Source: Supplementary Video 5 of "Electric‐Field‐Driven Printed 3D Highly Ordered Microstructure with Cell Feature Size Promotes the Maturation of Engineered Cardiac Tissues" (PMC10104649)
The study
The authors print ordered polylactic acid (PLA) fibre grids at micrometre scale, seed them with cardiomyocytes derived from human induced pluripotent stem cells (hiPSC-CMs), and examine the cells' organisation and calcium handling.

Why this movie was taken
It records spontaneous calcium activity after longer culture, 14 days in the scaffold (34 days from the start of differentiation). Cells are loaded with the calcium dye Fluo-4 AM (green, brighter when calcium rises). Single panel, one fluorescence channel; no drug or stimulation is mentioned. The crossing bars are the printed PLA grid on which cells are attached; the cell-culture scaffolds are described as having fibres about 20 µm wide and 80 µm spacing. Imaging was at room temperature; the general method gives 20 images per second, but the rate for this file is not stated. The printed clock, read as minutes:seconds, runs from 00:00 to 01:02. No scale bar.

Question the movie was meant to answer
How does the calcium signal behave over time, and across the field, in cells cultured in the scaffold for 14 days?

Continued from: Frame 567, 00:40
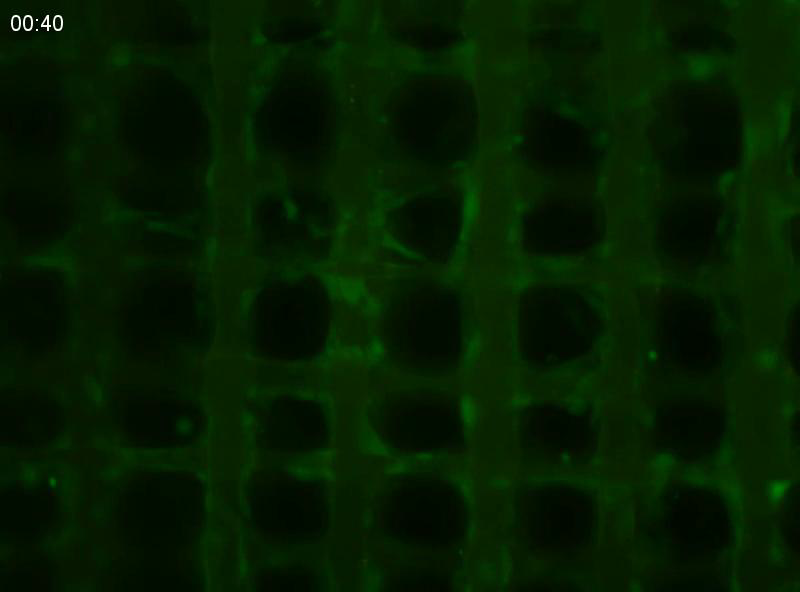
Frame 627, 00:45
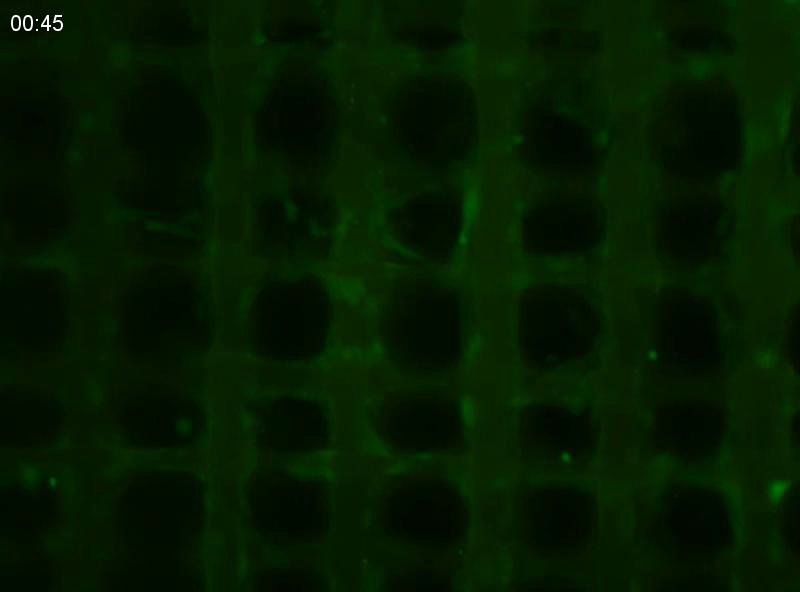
The cardiomyocytes fire and clear another shared calcium transient, and now sit near diastole with no new release. Fluo-4 is partway up across the whole lattice just before 00:42 and peaks within about half a second, with no resolved front. It then slips slightly, falls most between about 00:42.5 and 00:43.5 and tails off until 00:45. This upstroke follows the last by about 3.3 seconds, equal to the previous cycle. The quiet state, lower than at 00:40, has lasted longer after the upstroke, so SERCA and sodium-calcium exchange have probably had more time to clear the cytosol.

Two tiny bodies depart from the lattice. The one in a lower pore, already brightening at 00:40, stays bright through both the upstroke and the decline, so it does not simply come into focus as the network relaxes; a slow calcium rise in a separate cell fits better, though drift in depth is possible. The spot on the fibre edge beside the central pore beats with the network but adds a small extra rise at about 00:44, between beats, as local calcium release would.

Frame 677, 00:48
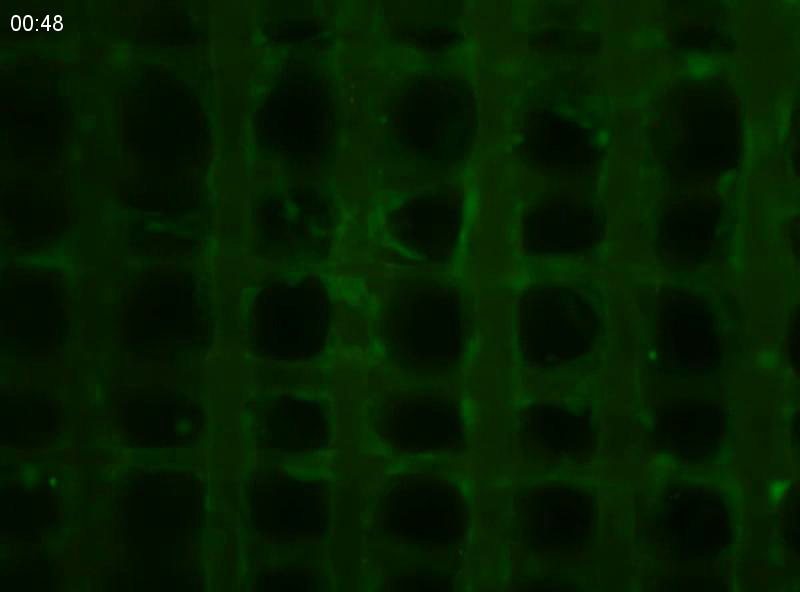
The cardiomyocytes fire and clear another shared calcium transient, then begin the next, and they are now only at the foot of its upstroke. Fluo-4 rises from near diastole at 00:45 to a high level in about half a second, then falls, gently at first, until late in 00:48. The new rise is still small, yet fibre-edge cells on opposite sides of the field and cells at the central pore have already begun to brighten. Even at this early stage no region clearly leads, so excitation probably crosses the lattice quickly through gap junctions, although a fast wave remains possible. The two beats are about 3.5 seconds apart, the longest interval yet, so the pacemaker is still slowing.

The tiny body in the lower pore stays bright through the first beat, then fades from about 00:47 and is gone before this trough. Its episode lasted about seven seconds and spanned two network beats, which fits a slow calcium rise in an uncoupled cell better than focus changing with each beat. A rounded body at the edge of an upper pore does the reverse: it brightens with the beat and does not return to its earlier level, perhaps a stressed cell accumulating calcium.

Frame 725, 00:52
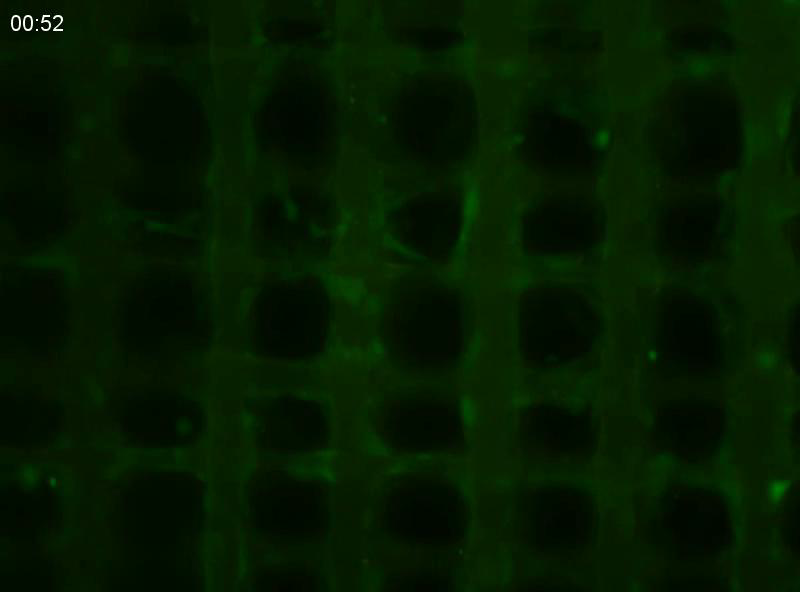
The cardiomyocytes complete the calcium release that was just starting at 00:48, then clear it and rest near diastole with no new beat. Fluo-4 climbs from that small rise to a strong peak within about half a second, in cells on separate fibres and across pores alike, so the early brightening did lead to a full shared transient. The signal loses just under a third of the rise over the next half second, continues down through 00:50, then tails off until 00:52, when pore-bridging cells almost merge with the fibre glow.

The cycle has already lasted roughly 3.4 seconds, while the peak still looks full. A fibre-edge cell or cluster beside a lower central pore stays visible after its neighbours fade, probably through thicker cells or more dye, perhaps also slower removal. The rounded body at the edge of the upper pore steps up again with this beat and remains bright at 00:52, so its baseline is climbing while the network returns to rest. The fibres do not visibly shift during the transient; any contraction may be too weak to bend the PLA, which is stiff compared with cardiac tissue.

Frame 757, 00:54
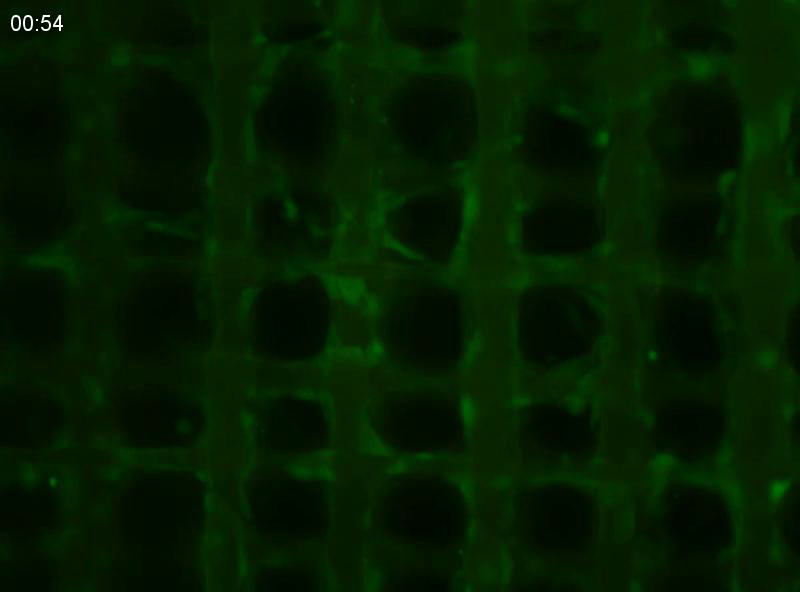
The cardiomyocytes end their pause with another shared calcium release and are now well into clearing it. From near diastole at 00:52, Fluo-4 makes most of its rise within about 0.4 s and peaks by roughly 0.6 s. Fibre-edge and pore-bridging cells across the field are already bright partway through, with no resolved front. The signal slips at first, loses half of its rise about a second after the peak and then slows. Cells still stand above their 00:52 level, so SERCA and sodium-calcium exchange probably have calcium left to remove.

This upstroke follows the last by nearly 3.6 seconds, again the longest interval so far. The shared pacemaker has therefore kept slowing since the start and has not settled. Calcium clearance has slowed too: the first full beats lost half of their rise in about 0.7 s. Slower pacing and slower removal together would fit gradual cooling, though rate-dependent changes in the cells could do the same. The full peak after the longer wait suggests that calcium stores and coupling remain sufficient for a network-wide release.

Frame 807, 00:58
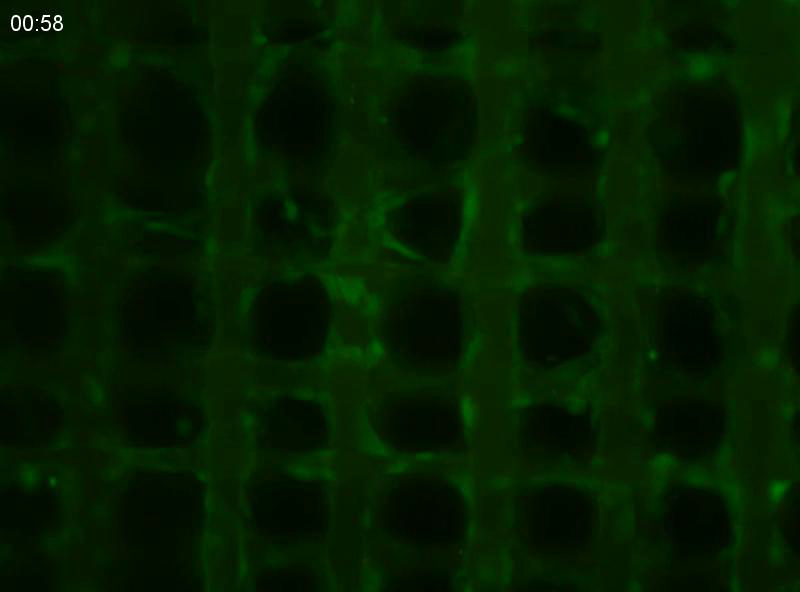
The cardiomyocytes clear the previous release, fire one more shared calcium transient and are now more than halfway through clearing that one too. Fluo-4 sinks to its trough just before 00:56, where the pore-bridging cells almost merge with the fibre glow. It then reaches a strong peak within about 0.7 s, on separate fibres and across pores together, with no resolved front. The signal gives up only about a tenth to a seventh of its rise in the next third of a second, then falls through 00:57 to its present level, repeating the gentle start and slower decline.

The lattice now looks almost as it did at 00:54, in the same cells and at nearly the same brightness, so the network has returned to a similar phase after about 3.6 seconds. That fits one full beat cycle, only slightly longer than the last, so the slowing continues but in smaller steps. The matching decay suggests that removal, probably by SERCA and sodium-calcium exchange, is consistent between these two beats, with little bleaching or store depletion from one to the next.

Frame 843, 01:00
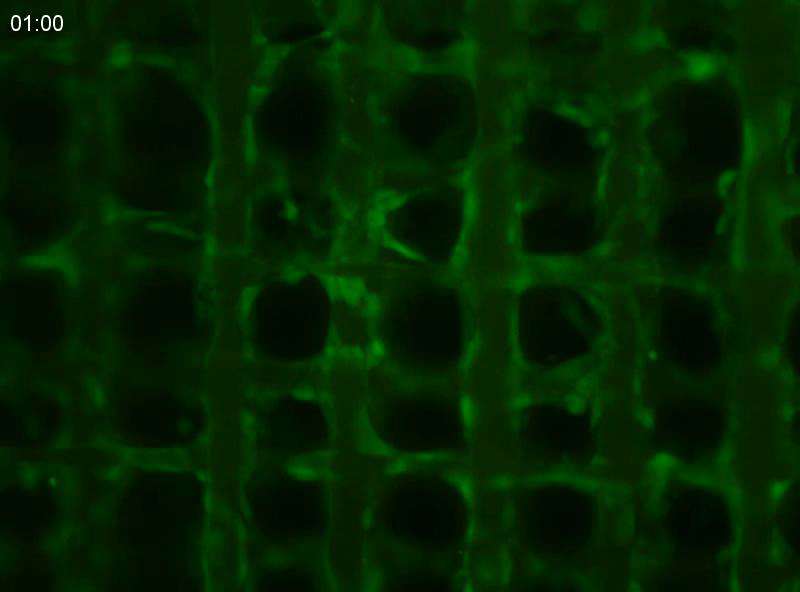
The cardiomyocytes finish clearing the previous release, fire together again and are now in the early part of the next decline. Fluo-4 tails off for a little over a second after 00:58, until the cells almost merge with the fibre glow. It then makes most of its rise within about 0.4 s, on separate fibres and across pores alike, with no resolved front. It gains slightly over the next 0.2 s or so and is already slipping by 01:00. This upstroke follows the last by about 3.6 seconds, no longer than the cycle before, so the shared pacemaker is holding its slow rhythm for now, and the rise is almost as large as in early beats.

Clearance is less uniform than activation. At 00:58 cells lining one fibre near the field's edge had nearly vanished while the central patch stayed visible, yet both are bright by the first sight of the new rise. Across recent beats the central patch has taken roughly 1.1 s to lose half of its rise, against about 0.9 s in typical cells. Slower calcium removal there probably contributes, although the patch is also brighter at rest through dye or thickness.

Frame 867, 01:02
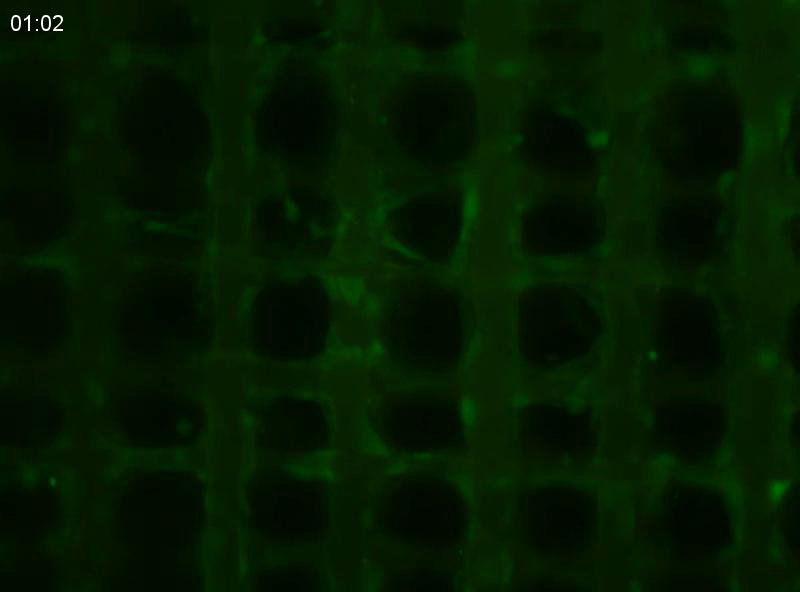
The cardiomyocytes clear the last shared calcium release and end the movie near diastole, with no new beat. Fluo-4 falls most over roughly the first second, then tails off until cells bridging pores and lining separate fibres nearly merge with the fibre glow. This again fits SERCA and sodium-calcium exchange slowing as calcium runs down. The central patch and one fibre-edge cell below it stay visible, probably through slower removal combined with more dye or thickness.

The body beside the outermost fibre keeps nearly the same brightness and only stands out because its neighbours dim, so it reports neither a beat nor relaxation. The rounded body at the edge of the upper pore is still bright and now looks broader, as a rounding or blebbing cell with raised calcium might, although a shift in depth cannot be excluded.

Overall, this field behaves as one spontaneously beating, probably gap-junction-coupled network, with a few small bodies on their own time course. Its interval lengthened from about 2.4 to 3.6 seconds, with no skipped beats. Peak brightness fell by about a quarter, but the troughs fell as well and the size of each rise was nearly kept. Wave direction and force remain unresolved.

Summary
The hiPSC-cardiomyocytes line the PLA fibres, bridge some pores and fire spontaneously as one network. In each beat, Fluo-4 rises in about half a second along separate fibres and across pores, starts to fall gently (roughly 15% of the rise in 0.3 s, 30% in 0.5 s), then declines over two to three seconds. In cardiomyocytes generally, this reflects triggered sarcoplasmic reticulum release through ryanodine receptors, then removal by SERCA and sodium-calcium exchange. Shared timing suggests gap-junction coupling.

Twenty upstrokes follow the opening decline. Their interval lengthens almost steadily: 2.4 s at first, 2.7 s near 00:17, 3.1 s near 00:28, 3.5 s near 00:48 and 3.6 s at the end, where it may be levelling off. Clearance slows too, from about 0.7 s to 0.9–1.0 s for half of the rise. Peak brightness falls by about a quarter, but troughs and fibre glow fall similarly and the rise shrinks by only about a tenth, so bleaching explains most of the dimming. Contraction remains unproven.

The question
The movie largely answers it. The calcium signal repeats through the minute with no skipped or extra beat, slowing from about 25 to 16.5 beats per minute. Across the field every large group of cells takes part in every beat. Averaged over the twenty beats, upstroke times across the lattice lie within about 60 ms of the field mean, less than one recorded frame (about 70 ms). Small local differences repeat from beat to beat, with a weak tendency for one upper corner to lead, but they form no clean front and may reflect different rise speeds or video compression. This supports one synchronous rhythm; wave speed, direction, pacemaker location and absolute calcium remain unknown.

The study's 8-day recording also shows cells on separate fibres firing together, and it also slows, from roughly 2.5 s between beats to nearly 5 s, then has one gap of about 13.5 s and irregular intervals of 6 to 9 s. So synchrony was already present by day 8. The steadier rhythm at day 14 might reflect maturation, but one field of each age cannot show that, nor what the scaffold contributes.

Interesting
1. The interval lengthens by half within a minute, clearance slows with it, and the 8-day culture slows as well, so the recording conditions are a likely cause. Cooling fits: hiPSC-cardiomyocytes beat more slowly as temperature falls and stop near 20 °C [PMC10098744]. Illumination, dye effects or rate-dependent changes remain possible. I am confident of the trend, not its cause. Test with recordings at 37 °C, lower light doses and dye-free field-potential measurements.

2. A few small bodies follow their own time course. One in a lower pore brightens in separate episodes, near 00:04, 00:18, 00:24 and from 00:40 to 00:47, the last spanning two beats. A spot on a fibre edge adds small rises between beats near 00:31 and 00:44. A rounded body at an upper pore brightens from 00:45 and stays bright. Uncoupled or stressed cells with their own calcium rises are probable; movement in depth is possible. The body beside the outermost fibre is nearly constant throughout. Test with viability and lineage stains and focal stacks.

3. The central patch and some fibre-edge cells lose half of their rise in about 1.1–1.2 s, against about 0.9 s typically, so slower removal probably adds to their brighter resting signal. Test with a ratiometric indicator and SERCA inhibition.

